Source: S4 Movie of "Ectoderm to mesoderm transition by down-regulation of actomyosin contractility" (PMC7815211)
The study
The authors compare ectoderm and mesoderm cells from early Xenopus gastrulas, alone, in small groups and as tissue explants, and test how Rho/Rock-dependent actomyosin contractility relates to their shape, adhesion and movement.

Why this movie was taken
It is part of the tests of short-term Rock inhibition on ectoderm. A small group of dissociated ectoderm cells on fibronectin-coated glass is treated with the Rock inhibitor Y27632 (50 µM) and imaged live by spinning disc confocal microscopy, 60× objective. Red: Vinculin-Cherry, which marks cell-matrix adhesive structures where it concentrates; green: membrane YFP, which outlines cells. Expression level varies from cell to cell. The caption describes two panels (left ventral plane, right maximal projection), but the frames seen show one panel; which view it is is unsure. The first frame is a title card. One frame every 4.5 min for 45 min; a clock is printed (last frame 00:45:30). The paper's figure legend puts inhibitor addition at time 0; whether this clock uses that zero is not stated. Scale bar 20 µm.

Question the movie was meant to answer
Do the shape and arrangement of the grouped cells, their edges and the distribution of vinculin change during Rock inhibitor treatment, and if so, how and when?

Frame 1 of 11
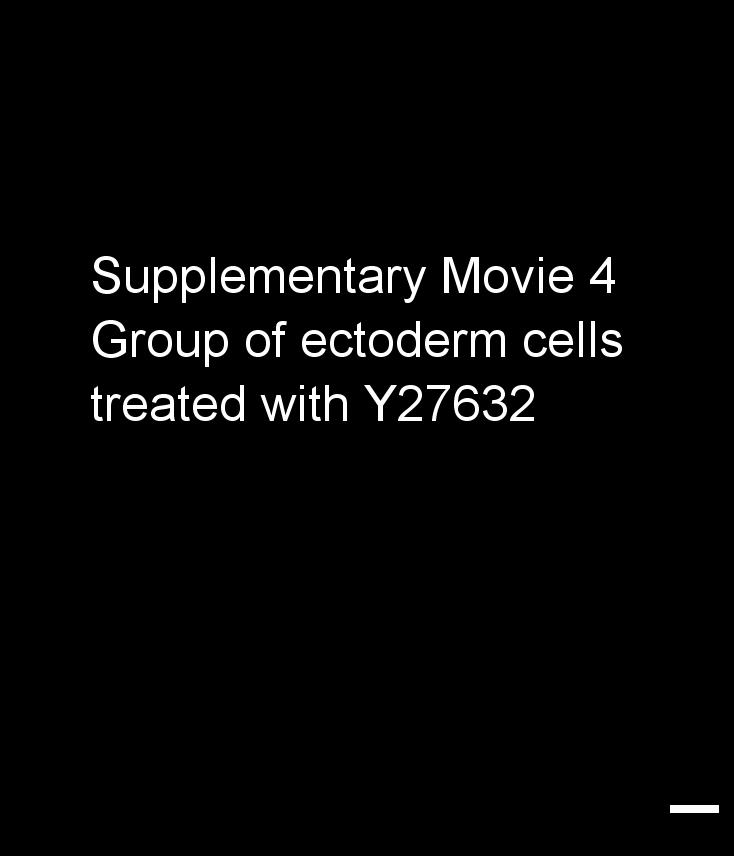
The system is a small cluster of ectoderm cells from an early Xenopus gastrula, resting on fibronectin. These large, yolky cells hold each other through cadherin contacts and can grip the matrix through integrins. Beneath each membrane lies an actomyosin cortex, where Rho activates Rock, and Rock raises myosin II activity by phosphorylating its light chain and inhibiting the phosphatase that would reverse this. In other cells, cortical tension rounds cells up and restrains protrusions, while it also loads and matures focal adhesions, to which vinculin is recruited under force.

Y27632 blocks Rock, so the experiment asks which of these roles dominates here. If tension mainly keeps ectoderm cells compact, relaxing it should let them flatten, spread and perhaps build new vinculin-rich adhesions; if tension mainly sustains adhesions, vinculin should disperse and the edges should lose their hold. Cell-cell contacts could also loosen or rearrange. Membrane YFP will report outlines and edges, and Vinculin-Cherry will report adhesive structures where it concentrates, allowing for uneven expression between cells.

The state of the cells is still unknown: this frame is only a title card naming the grouped ectoderm and the treatment, so it gives no untreated baseline for shape, contacts or vinculin.

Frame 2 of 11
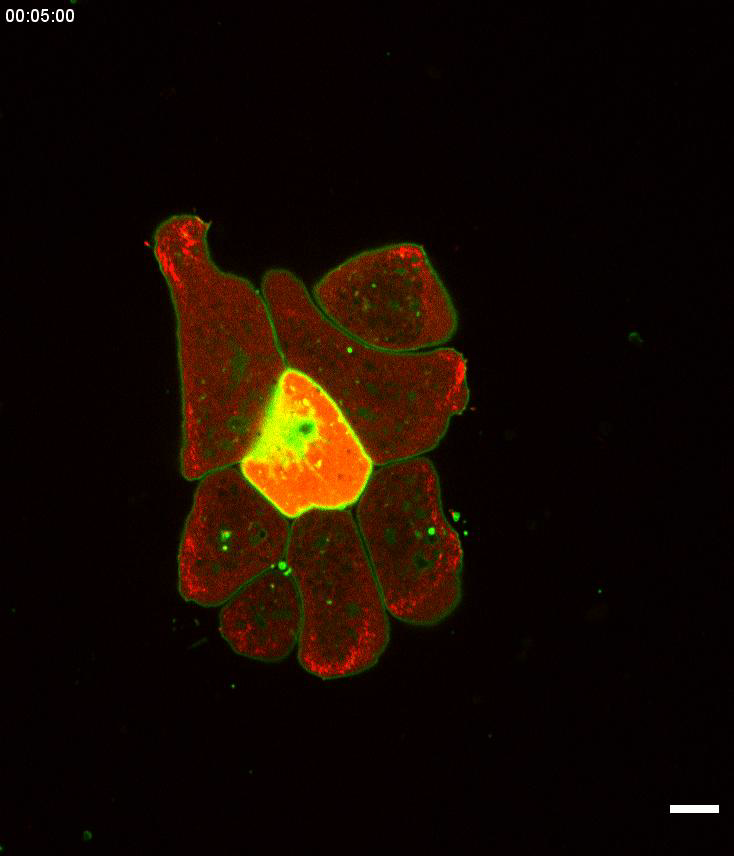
At this first view, the ectoderm cells hold together as a cohesive group of eight while gripping the fibronectin mainly around the outside. Vinculin concentrates in patches and short streaks near the free edges, most clearly in the arm extended by one outer cell and in the rims of the cells below, and is sparse along cell-cell borders. This suggests that integrin adhesions are being built or loaded where cells face open matrix, while neighbours restrict protrusion at shared borders. Those borders are mostly smooth and close, though one outer cell is partly separated by a narrow cleft. The central cell's intense signal probably reflects high expression of both constructs, so its adhesions cannot be judged.

The crisp vinculin structures suggest a plane near the glass. If the clock starts at inhibitor addition, Rock has already been inhibited for 5 min, so these outward shapes and adhesions may be pre-existing or an early response; no untreated view separates the two.

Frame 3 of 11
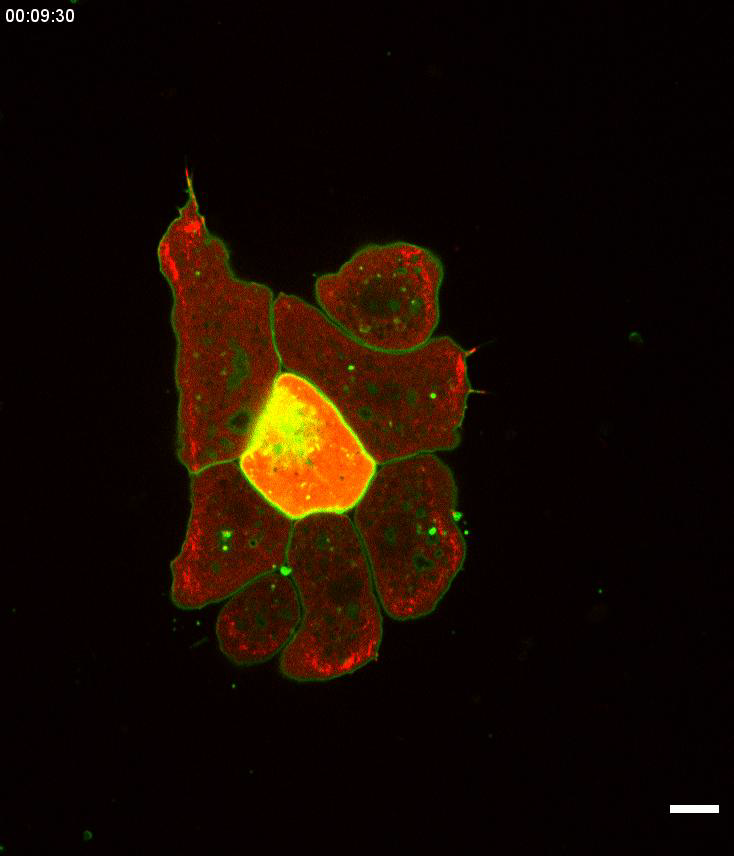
The outer cells are now actively remodelling their free edges, while the group keeps the same cells, contacts and roughly the same spread area. The long arm replaces its blunt end with a tapered tip and a thin spike, and the neighbour across the group sends out two spikes. All reach past the earlier cell edge and carry vinculin signal, which favours new filopodium-like protrusions attached to fibronectin over fibres left by simple withdrawal, although an extension and partial retraction between frames is possible.

Elsewhere the edges become more angular and uneven: the arm's flank bulges, while the most loosely attached cell pulls in on one side. Weakened cortical tension would probably let actin-driven protrusion act locally in this way, but ordinary motility could too.

Vinculin remains in peripheral patches and streaks, so adhesions have not broadly dispersed. Rock activity may be only partly reduced, or these adhesions may need little of it.

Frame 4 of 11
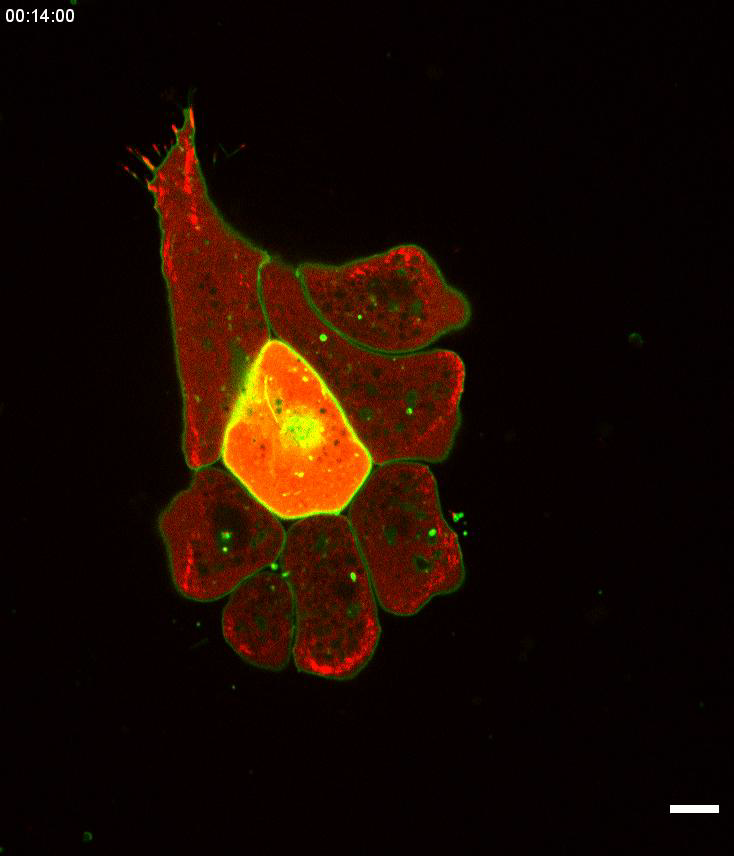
The arm-bearing ectoderm cell is now elongating strongly: its body passes the reach of the earlier spike and grips fibronectin beyond it. Vinculin forms long streaks along the tip's axis, with short spikes beside it; these could be filopodia, or fibres left after a wider protrusion pulled back. The bulged flank has become a smooth concave arc between the tip and its neighbour. Such an arc probably means an edge pulled between two anchors, so some tension likely persists despite the inhibitor.

The cell stays attached to its neighbours as it advances, and their shared border and the apex of the central cell shift the same way, as if towed. Its rear narrows while the central cell widens into that space.

Responses differ among the others. The loosely attached cell spreads along its neighbour and pushes out a blunt lobe with little vinculin, while that neighbour loses its two spikes. The lower cells keep peripheral vinculin, so Rock inhibition has still not dispersed adhesions generally.

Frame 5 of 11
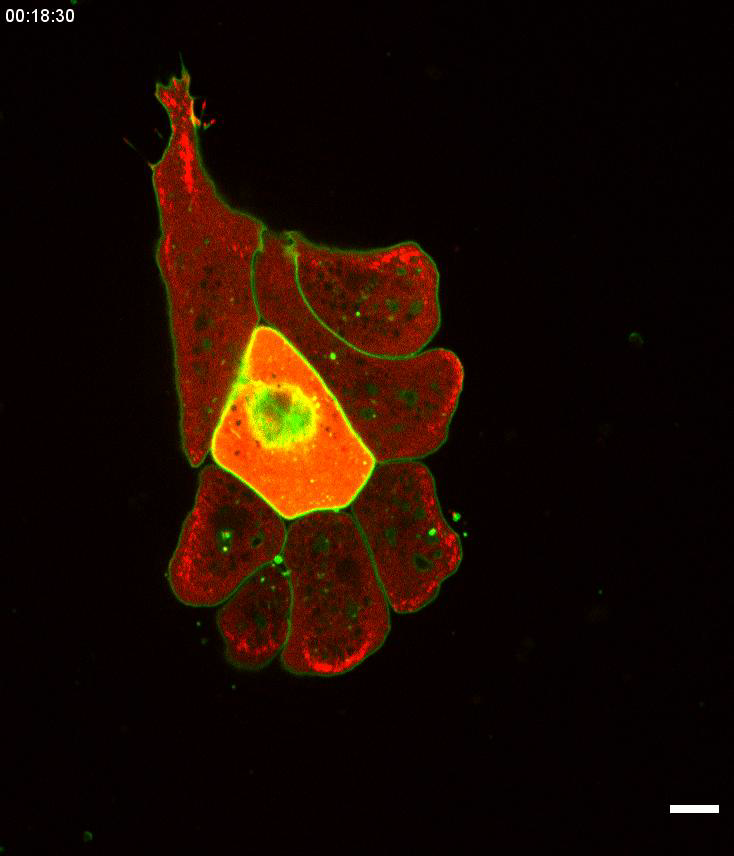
The arm-bearing ectoderm cell keeps advancing, apparently by adding new grip ahead of old. Its main vinculin streak stays nearly fixed to the substrate while the tip moves roughly 15 µm beyond it and splits into a small ragged end with fresh vinculin. Most flank spikes have gone and a new set lies on the opposite side, so these fine contacts turn over within minutes. The cell's rear tapers to a point, loses its vinculin streak and yields ground to the central cell.

Both upper contacts and the central cell's apex shift the same way, strengthening the case for coupled movement. The loosely attached cell withdraws its vinculin-poor lobe but keeps its vinculin-rich edge, as expected if unanchored protrusions do not last. The narrow cleft beside it now looks closed, so adhesion between these cells is probably tightening rather than failing.

Lower-cell edges become smoother; in one, a vinculin streak gives way to a dotted rim, possibly from reduced tension.

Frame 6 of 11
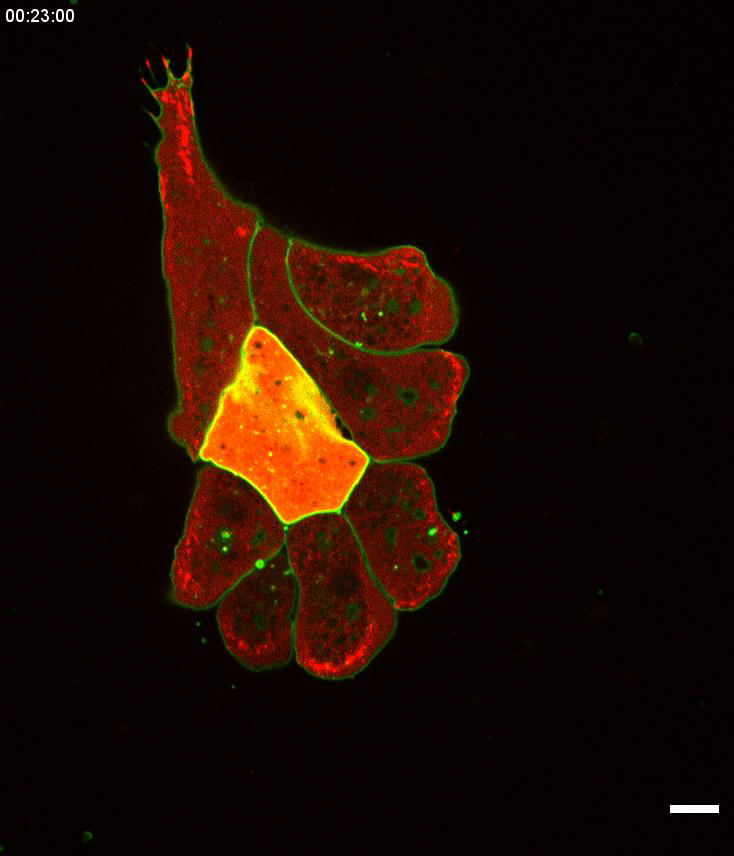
The leading ectoderm cell now pauses its body advance while still probing the fibronectin. Its ragged end becomes a crown of thin spikes, several tipped with vinculin, joined by concave membrane. Some reach beyond the previous outline, so retraction alone cannot have left them all. The long vinculin streak behind holds its place, suggesting that this anchorage outlasts the fine contacts. A small lobe forms at the rear, possibly a bleb or renewed protrusion.

The loosely attached cell again extends a vinculin-poor lobe, while vinculin streaks lengthen along its anchored upper edge. Its ragged contact end has become a neat junction, supporting maintained adhesion. The central cell, however, becomes more angular and a small gap opens beside one neighbour: perhaps local pulling or incomplete sealing. Its round membrane-rich zone, possibly perinuclear, has vanished; a focus change or internal movement could explain this.

The lower cells change little and keep peripheral vinculin, so the response remains uneven across the group.

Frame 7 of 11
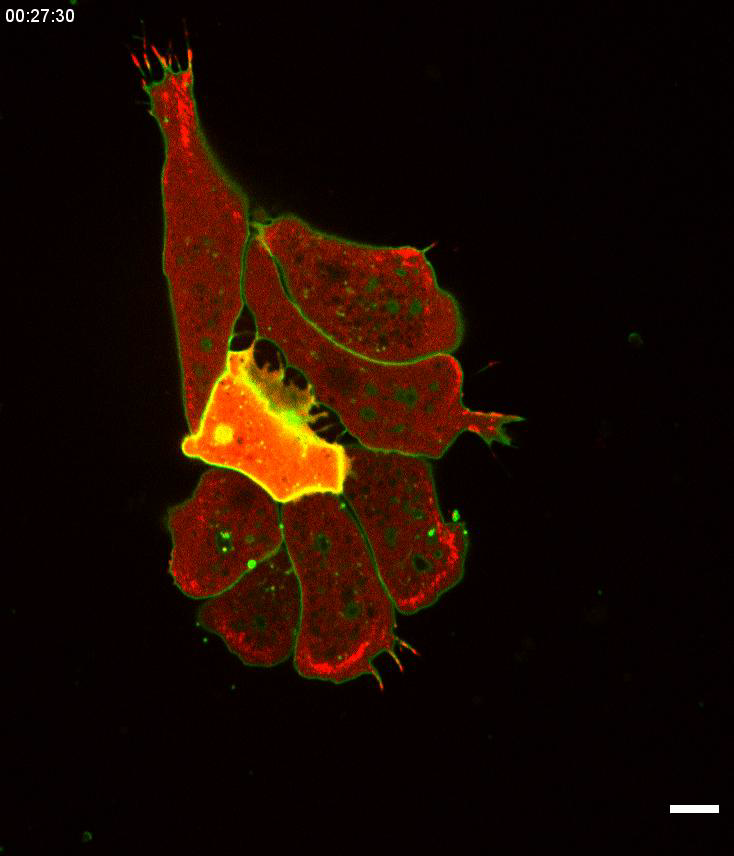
The group is now coming apart locally: the central ectoderm cell loses close contact with the neighbour where the small gap opened, so that gap was an early separation. Rounded holes divide the border, while thin strands and a faint veil of the central cell still span it, probably membrane tethers held by remaining cadherin contacts. The cell shrinks in this plane and its rims thicken, suggesting contraction or lifting from the glass. This could reflect residual contractility, weakened adhesion or pulling from outside.

That neighbour simultaneously sends a forked, vinculin-streaked arm away from the tear, which may help pull it free. A lower cell makes three vinculin-bearing spikes past its former edge, so vigorous protrusion is no longer confined to the original leader.

The loosely attached cell slides along its neighbour to meet the leader, while the leader's rear withdraws and exposes the central cell's corner. Contacts are therefore being exchanged as well as lost, and peripheral vinculin persists.

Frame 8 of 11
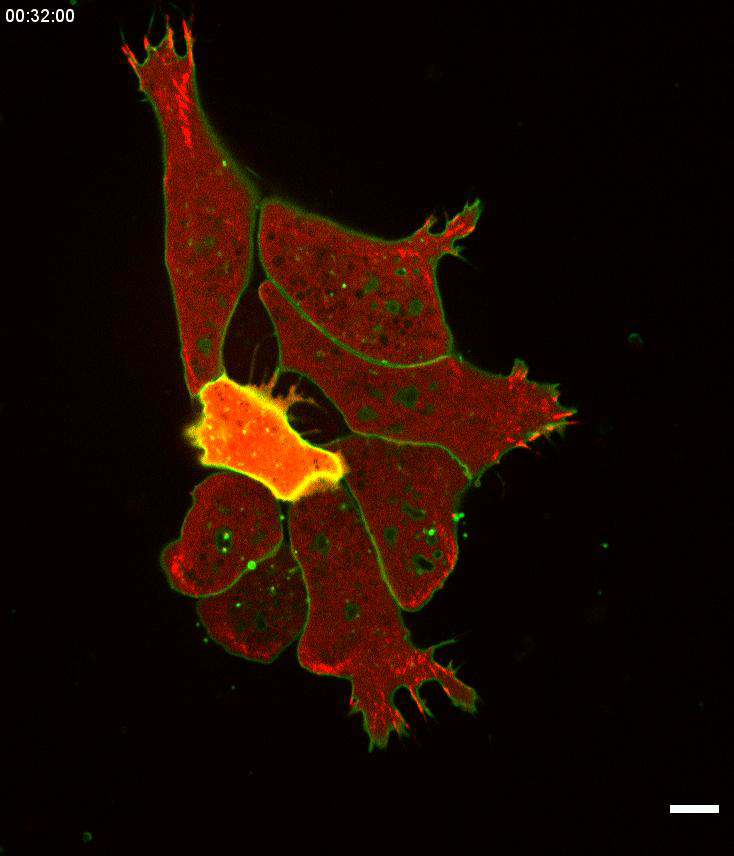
The ectoderm group has shifted into widespread spreading: three outer cells besides the leader now push branched, vinculin-rich protrusions over the fibronectin. The torn cell's forked arm becomes a broad spiked lamella, the lower cell's three spikes give way to a branching lobe, and the loosely attached cell sends out an arm where it had one short spike. Thin, vinculin-bearing contacts thus precede wider protrusions at the same sites, perhaps as footholds. Relaxed cortical tension may be letting actin-driven protrusion take hold outward, with adhesions still assembling despite the inhibitor.

Inside, the central cell's veil retracts to a few strands as the holes merge and enlarge. The torn cell's inner corner withdraws from the leader as its front advances, and the loosely attached cell takes over that contact along a longer border: a local neighbour exchange. Remaining borders stay close, so cohesion is rearranging more than collapsing. The lower cell on the leader's side stays compact.

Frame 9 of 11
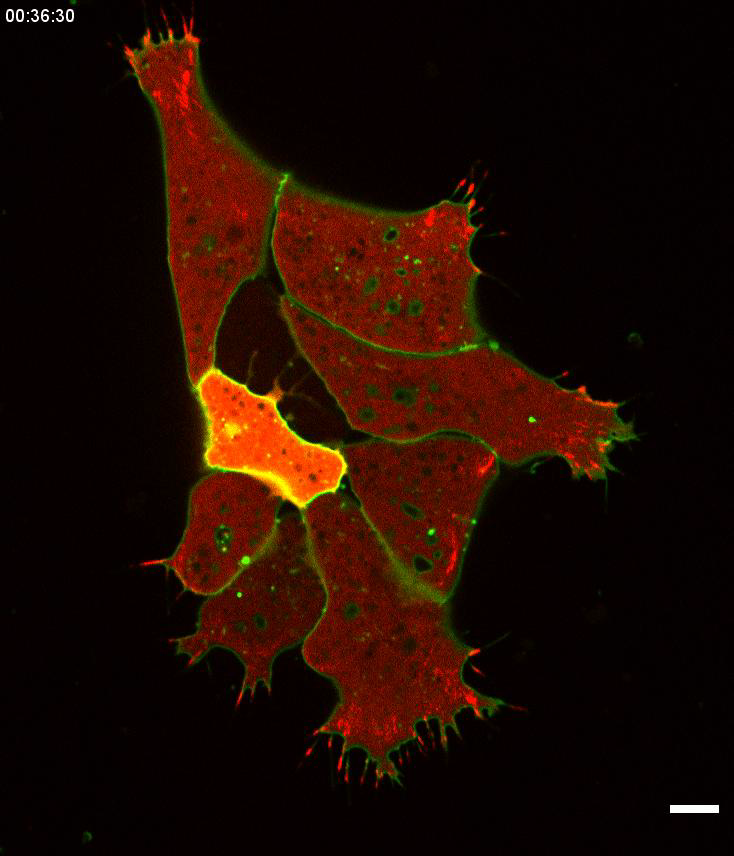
Spreading has now reached nearly every outer ectoderm cell. The lower cell on the leader's side, compact until now, puts out a vinculin-bearing spike, and its neighbour opens a ragged, spiked edge. The bottom cell fills in its branches to form a broad fan, while the torn cell's front advances about 25 µm. Only the lower cell beside the torn cell sends out nothing; its rounded flank straightens between its spreading neighbours, as if drawn taut. The loosely attached cell replaces its arm with a wider corner bearing detached-looking vinculin spots on thin processes; some lie beyond the old outline, so they are probably not all retraction fibres. Vinculin thus still assembles at many small sites. In 3T3 cells, small peripheral vinculin adhesions also survive Y27632 (PMC12386929), although remaining Rock activity cannot be excluded here.

The inner hole enlarges as the torn cell's rear follows its front and the leader's flank recedes. The central cell loses most of its strands and smooths its edge, so the breach is not resealing at the glass. The hole nevertheless holds an even vinculin signal well above open glass at the same distance from the central cell, so a raised cell body probably lies above it. Elsewhere, the leader and the loosely attached cell lengthen their outer contact, where membrane YFP intensifies, probably from apposed or folded membranes. Cohesion persists around the rim while the interior loosens near the substrate.

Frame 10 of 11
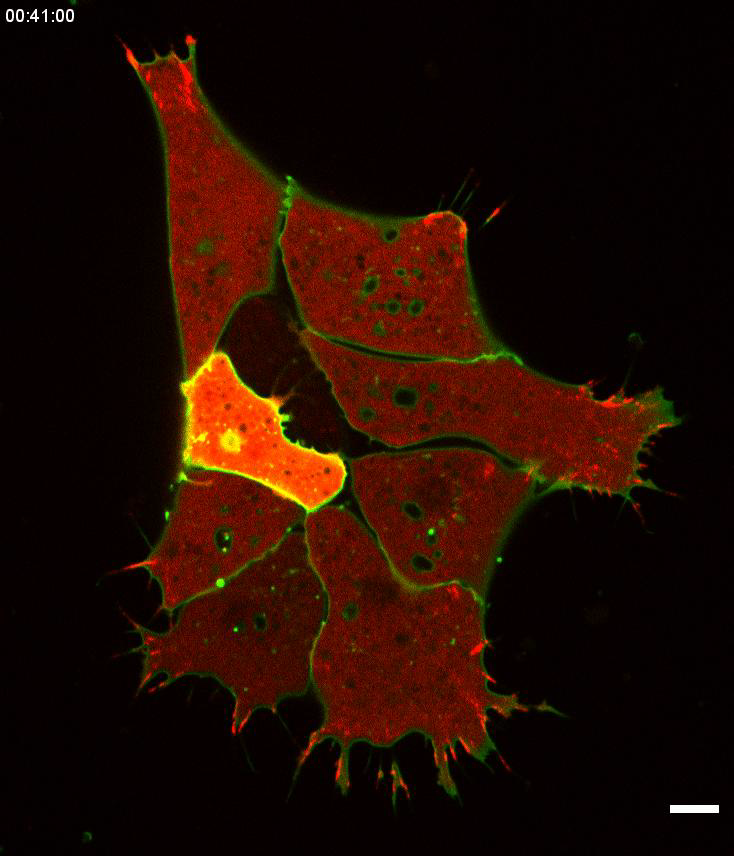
The ectoderm group is now spreading and sealing on its lower side while loosening further around the torn cell. The two lower cells on the leader's side flatten outward, the nearer losing its rounded shape, and their shared border straightens and lengthens as does the next one along. Relaxed cortical tension could allow both spreading and wider cadherin contact.

The torn cell's front advances almost 20 µm, and its rear follows. Clefts open along both flanks, but both outer contacts hold, so outward traction may be peeling the inner borders.

The leader, by contrast, loses ground for the first time: its arm's front falls back about 8 µm, its crown of spikes reduces to two vinculin-bearing corners joined by concave membrane, and the vinculin streak behind them has shortened to the outermost part of the arm. Its grip is probably narrowing to a few points. The loosely attached cell also pulls back its spiked corner, leaving vinculin-bearing remnants outside, and the bottom cell spreads at both corners while its middle edge dips between anchored branches. One lower cell loses its long peripheral vinculin streaks, yet vinculin persists elsewhere, suggesting adhesion turnover rather than general loss.

The central cell widens again, mainly outward along its free flank, while the leader's rear tip stays almost in place. Small bumps roughen its edge along the hole.

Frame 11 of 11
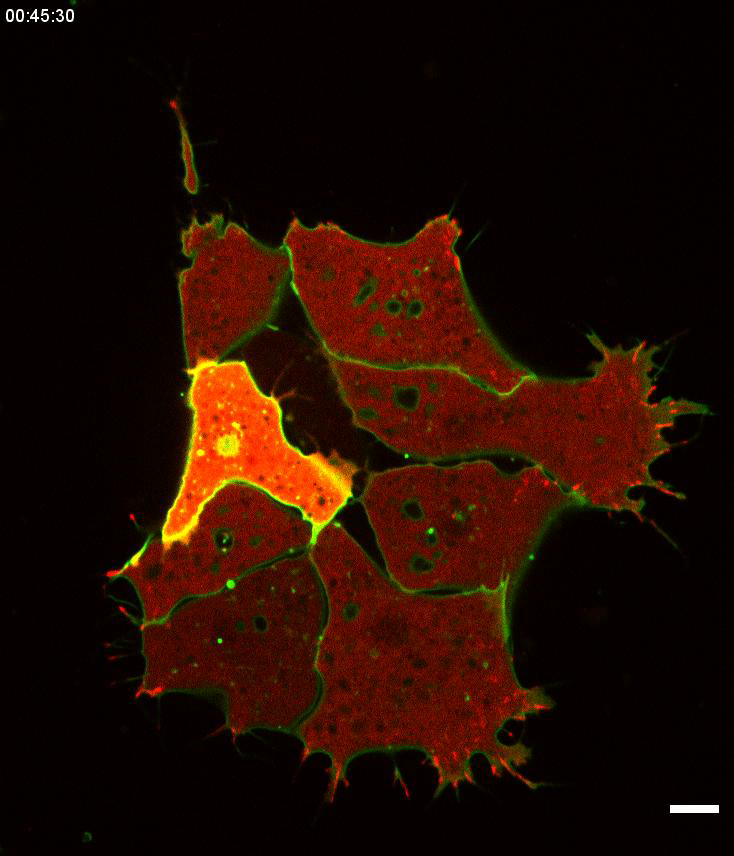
The leading ectoderm cell abruptly loses its long arm, its edge collapsing about 70 µm within 4.5 minutes. A thin, membrane-bounded piece with vinculin at its tip stays on the fibronectin, cut off from the body in this plane. It lies along the track of the arm's early vinculin streak, although that stretch had already lost its vinculin before the collapse. After its front had fallen back to two corners, the arm probably lost its last anchorage and recoiled; residual contractility or stored elastic tension could drive this despite Rock inhibition. The ragged stub has little vinculin.

The leader nevertheless keeps its neighbours. Its outer contact with the loosely attached cell recoils with it by about 27 µm, and that cell's edge sinks too, so the arm had been holding both under tension. The central cell widens beneath it, pushes a broad process some 30 µm into a strip the lower neighbour had occupied, and sends a ruffled veil into the hole, so the tear has not left it passive. The torn cell advances again, yet its cleft with the loosely attached cell reseals, showing reversible cohesion; other narrow clefts open lower down.

The bottom cell fills in membrane between vinculin-bearing branches. Through the treatment, then, outer cells become more protrusive and neighbours rearrange, while peripheral vinculin persists but turns over. Without a control in this movie, Rock's contribution cannot be isolated here.

